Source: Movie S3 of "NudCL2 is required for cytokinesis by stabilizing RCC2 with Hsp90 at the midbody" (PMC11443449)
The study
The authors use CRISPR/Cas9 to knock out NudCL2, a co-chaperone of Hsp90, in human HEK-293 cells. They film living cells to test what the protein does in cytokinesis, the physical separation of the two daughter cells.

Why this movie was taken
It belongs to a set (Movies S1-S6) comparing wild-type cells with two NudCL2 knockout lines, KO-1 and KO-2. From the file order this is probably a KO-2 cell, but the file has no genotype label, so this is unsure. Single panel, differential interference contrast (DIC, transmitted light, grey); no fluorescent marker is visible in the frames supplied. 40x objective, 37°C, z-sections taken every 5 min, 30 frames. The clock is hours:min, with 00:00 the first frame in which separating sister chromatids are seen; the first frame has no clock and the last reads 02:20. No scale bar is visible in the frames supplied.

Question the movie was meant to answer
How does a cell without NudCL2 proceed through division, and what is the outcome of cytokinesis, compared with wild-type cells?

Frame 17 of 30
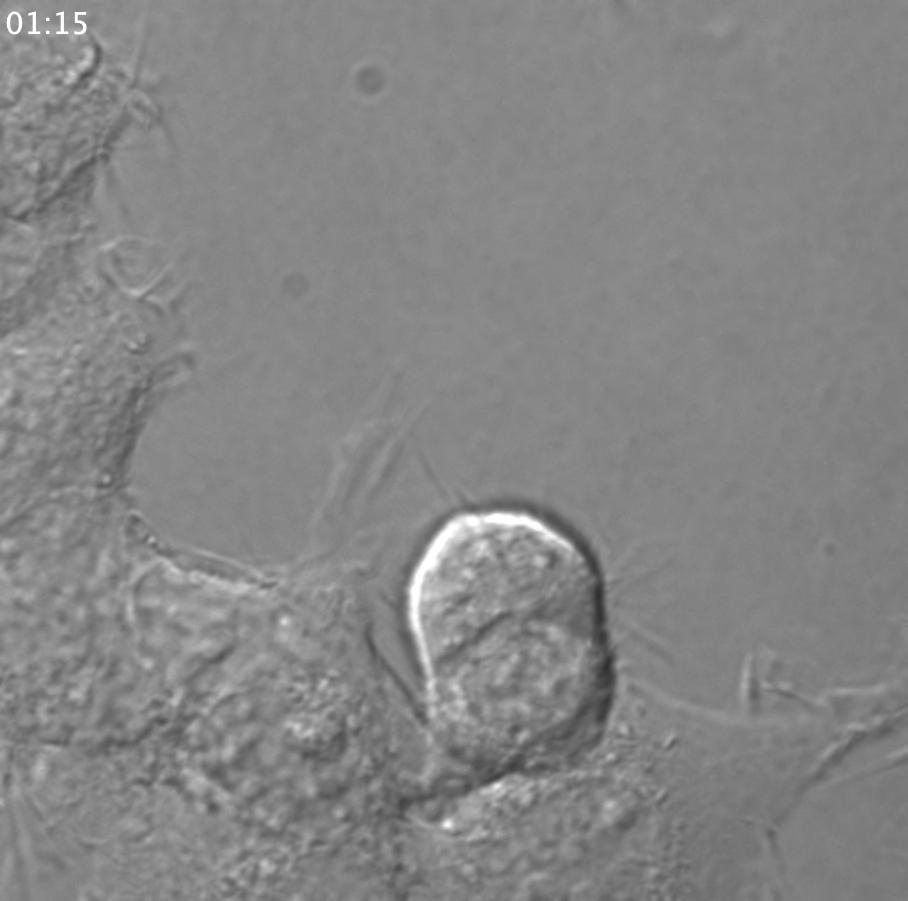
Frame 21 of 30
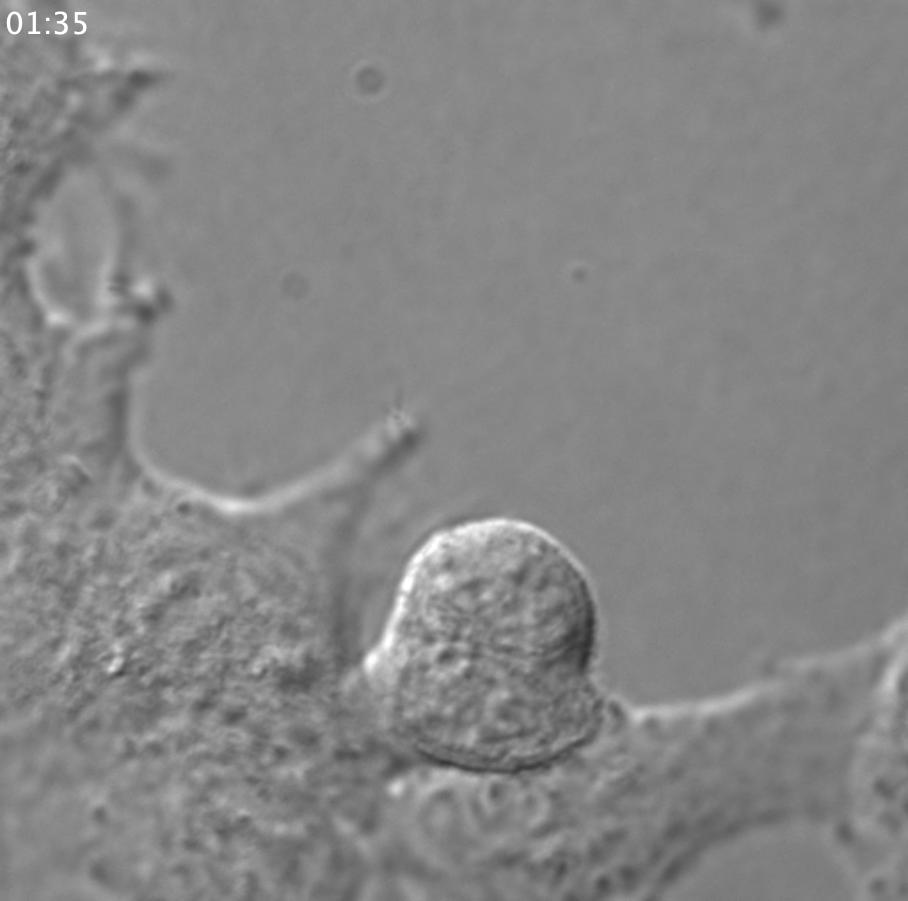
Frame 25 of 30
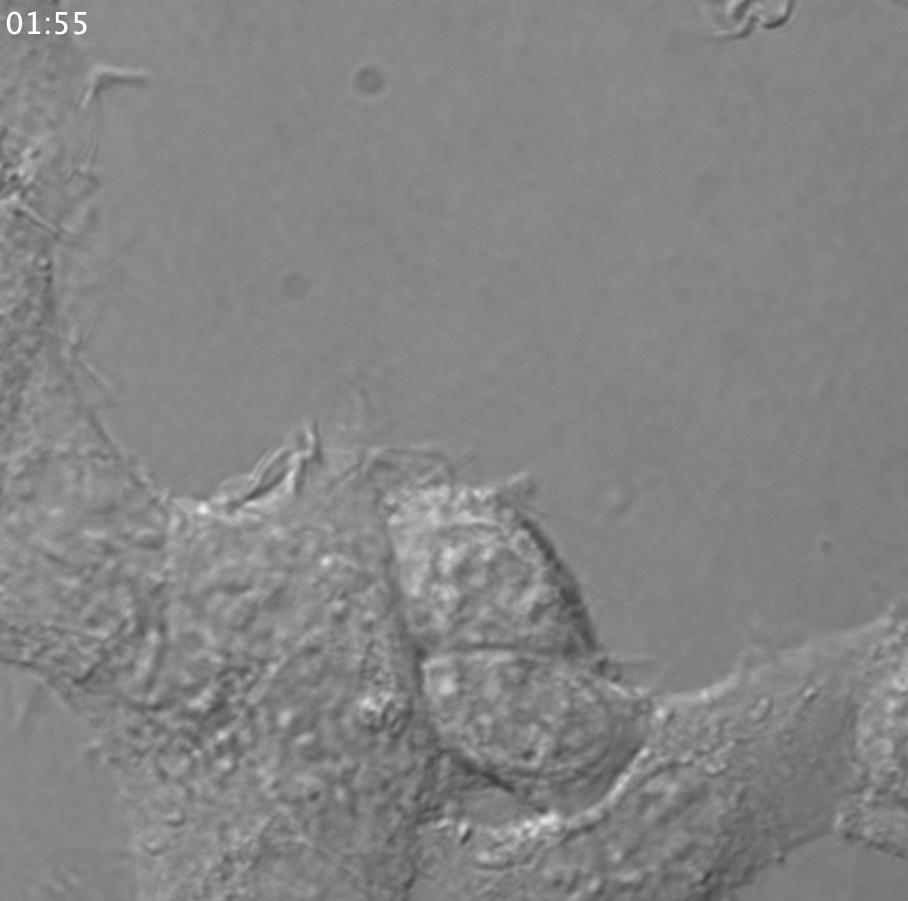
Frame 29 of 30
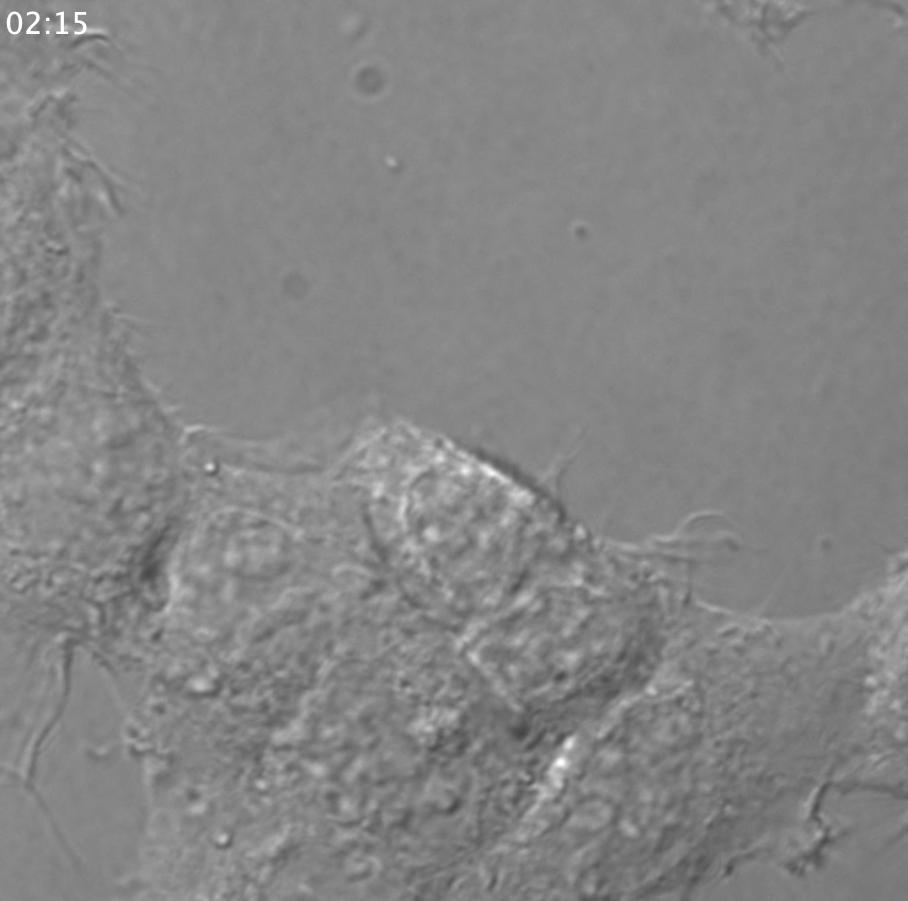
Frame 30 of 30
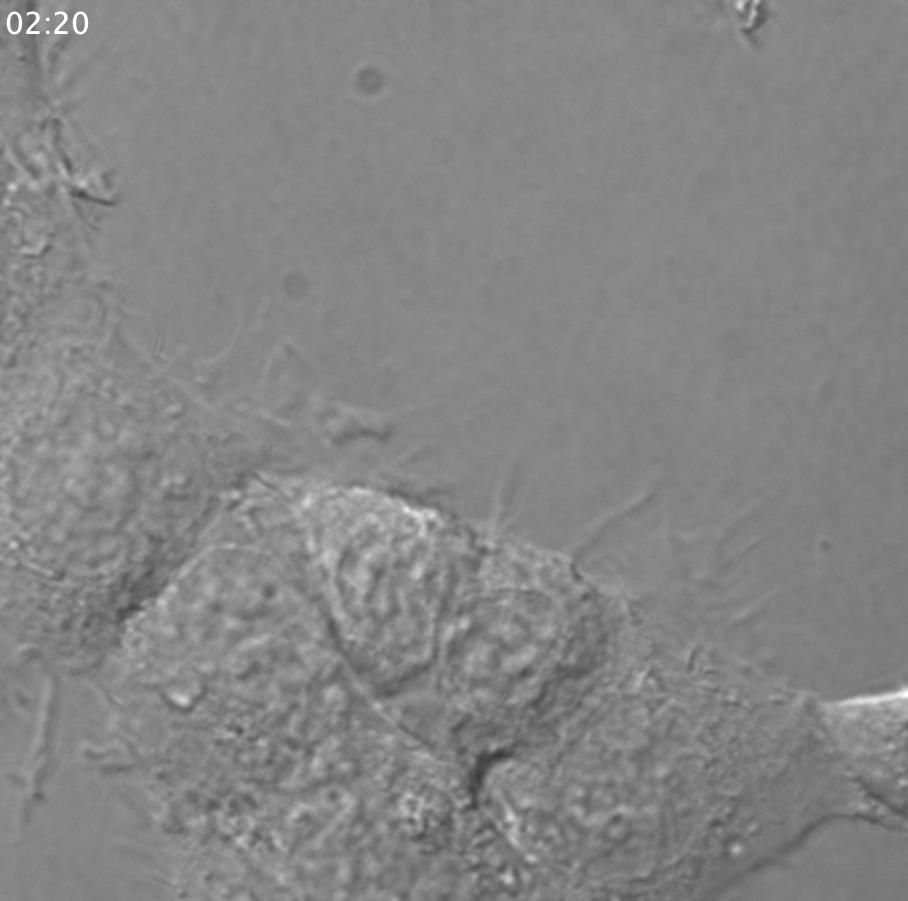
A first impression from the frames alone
Partition between the daughters is lost late, leaving two nuclei in one outline. The frames show a nearly complete line between the daughters at 01:55, only curved outlines hugging the nuclei from 02:00, and two similar nuclei in one outline at 02:20. Ring closure by 00:10 looked normal. It is established that an uncut bridge which loses its membrane anchorage can regress into a binucleate cell. I infer that this cell failed at bridge stability, more than an hour and a half after furrowing. The movie's purpose leads one to expect a cytokinesis defect, but the long delay before the boundary disappears is worth attention.

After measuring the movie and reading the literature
Daughter cells seem to rejoin after division
A human cell lacking NudCL2 pinches nearly in two within about ten minutes, but the halves press back together and by 2 h 20 min look like one outline with two nuclei; the source paper already reports this outcome, and the movie cannot prove when, or whether, the membrane between them vanished.

A HEK-293 cell enters anaphase and pinches to a narrow neck by 00:10. In the two wild-type movies, S1 and S4, the daughters then move apart on a thin bridge. Here they do not. The gap between them narrows by 00:20-00:30 and the pair is one compact body by about 01:10-01:20. A line between the halves is sharp at 01:25, 01:45 and 01:55. At 02:20 two similar nuclei lie in a common outline and I cannot trace a boundary between them by eye.

The end appearance that the first reader described is therefore there. The claim that the partition is lost after 01:55 is not established. The test that would settle it, a membrane marker or protein exchange between the halves, cannot be run on this movie. The line's strength falls to 1.16-1.37 at 02:10-02:20, but it was as low at 01:35, 01:40 and 01:50 and then returned. As a control I measured a boundary between different cells in the same late frames. It scored 1.32-2.43, while the final plane scored 1.24-1.54 depending on endpoints. The ranges overlap, so a membrane at 02:20 is not excluded.

The best explanation is still regression of a fully ingressed furrow (about 70% for this cell). The main rival is two daughters pressed flat with their membrane out of plane (about 30%). Two of three knockout movies, S2 and S5, end with two nuclei in one apparent outline; S6 is unclear because several nuclei overlap; neither of the two wild-type movies does so. Only S2 also shows a line that becomes unclear late, and its measured neck does not widen steadily. The cause is untested. Lost anchorage of the membrane at the bridge is an inference.

The paper already makes this its first result: about half of the knockout cells ingress fully and then regress. Fig. 1C uses this very cell and skips from 01:00 to 02:20. Failure is plotted at about 12% in wild type and 50-60% in knockouts, and Fig. S1 repeats the experiment.

Late regression is also known elsewhere. Human hepatocytes regress half an hour to 2.5 h after furrowing, with the membrane detached from the midbody, and CLIC1/CLIC4 knockout daughters reunite late. What is left as new is small: how long a partition stays visible in NudCL2-knockout pairs.

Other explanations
1. Two separate or bridge-linked daughters pressed flat, with the membrane tilted or out of the chosen plane at 02:20. About 30%. For: line dims and returns earlier; frame-30 plane scores 1.24-1.54, within reach of a true boundary's 1.32-2.43; early contact from 00:20-00:30. Against: outline passes the gap smoothly at frame 30; no edge-to-edge line visible by eye; the authors scored failure.
2. Timing variant of the best explanation (inside the 70%): cytoplasm reopened earlier, from 00:20-01:10, and the later line was an incomplete fold or touching nuclear envelopes. About 25%. For: early broadening. Against: sharp line at frames 19, 23, 25.
3. Focus or contrast artefact explains the whole appearance. This is the optical part of rival 1; on its own about 5%, since it does not explain the common outline.
4. Background failure unrelated to genotype (a cause, not an outcome). Possible for one cell: the paper plots about 12% failure in wild type.
5. Chromatin bridge. None seen, but there is no DNA label in this movie; not excluded.

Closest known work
Nearest: PMC11443449 (source, opened): same cell, same outcome; no regression time found.
Nearest independent: PMC11090133 (opened): human hepatocyte organoids complete ingression within two 5-min frames and regress half an hour to 2.5 h later, with membrane detached from the midbody, leaving binucleate cells. Same course and time range; differs in being physiological and seen with a membrane marker.
PMC6933522 (opened passages): CLIC1/CLIC4 double knockout, normal ingression and midbody, then late regression and reunion of daughters. Same kind, different gene.
PMC4830538 (opened passages): NudC depletion gives elongated bridges and, in work it cites, multinucleation. Relative of NudCL2, different bridge behaviour.
Abstracts only, in search: PMC12886786, PMC4395295.
Left as new: at most the length of time a partition stays visible in NudCL2-knockout pairs.

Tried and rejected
Line-strength tracking and its control on a known cell boundary with varied endpoints: cannot date the loss or exclude a membrane at 02:20. Automatic neck width in the main movie after frame 9: mask merges with neighbours, discarded. Neck width in S2: no steady trend; it ends at 110 px, no wider than the 108-111 px at 00:10-00:15, dominated by shape and filopodia, so it gives no support for regression. Partition in S5 and S6: hidden by the Hoechst overlay. Separated Hoechst in S6: several overlapping nuclear bodies, pair not assignable; my earlier count of 3 of 3 was narrowed to 2 of 3. Movies S7-S13 not opened (limit of five).

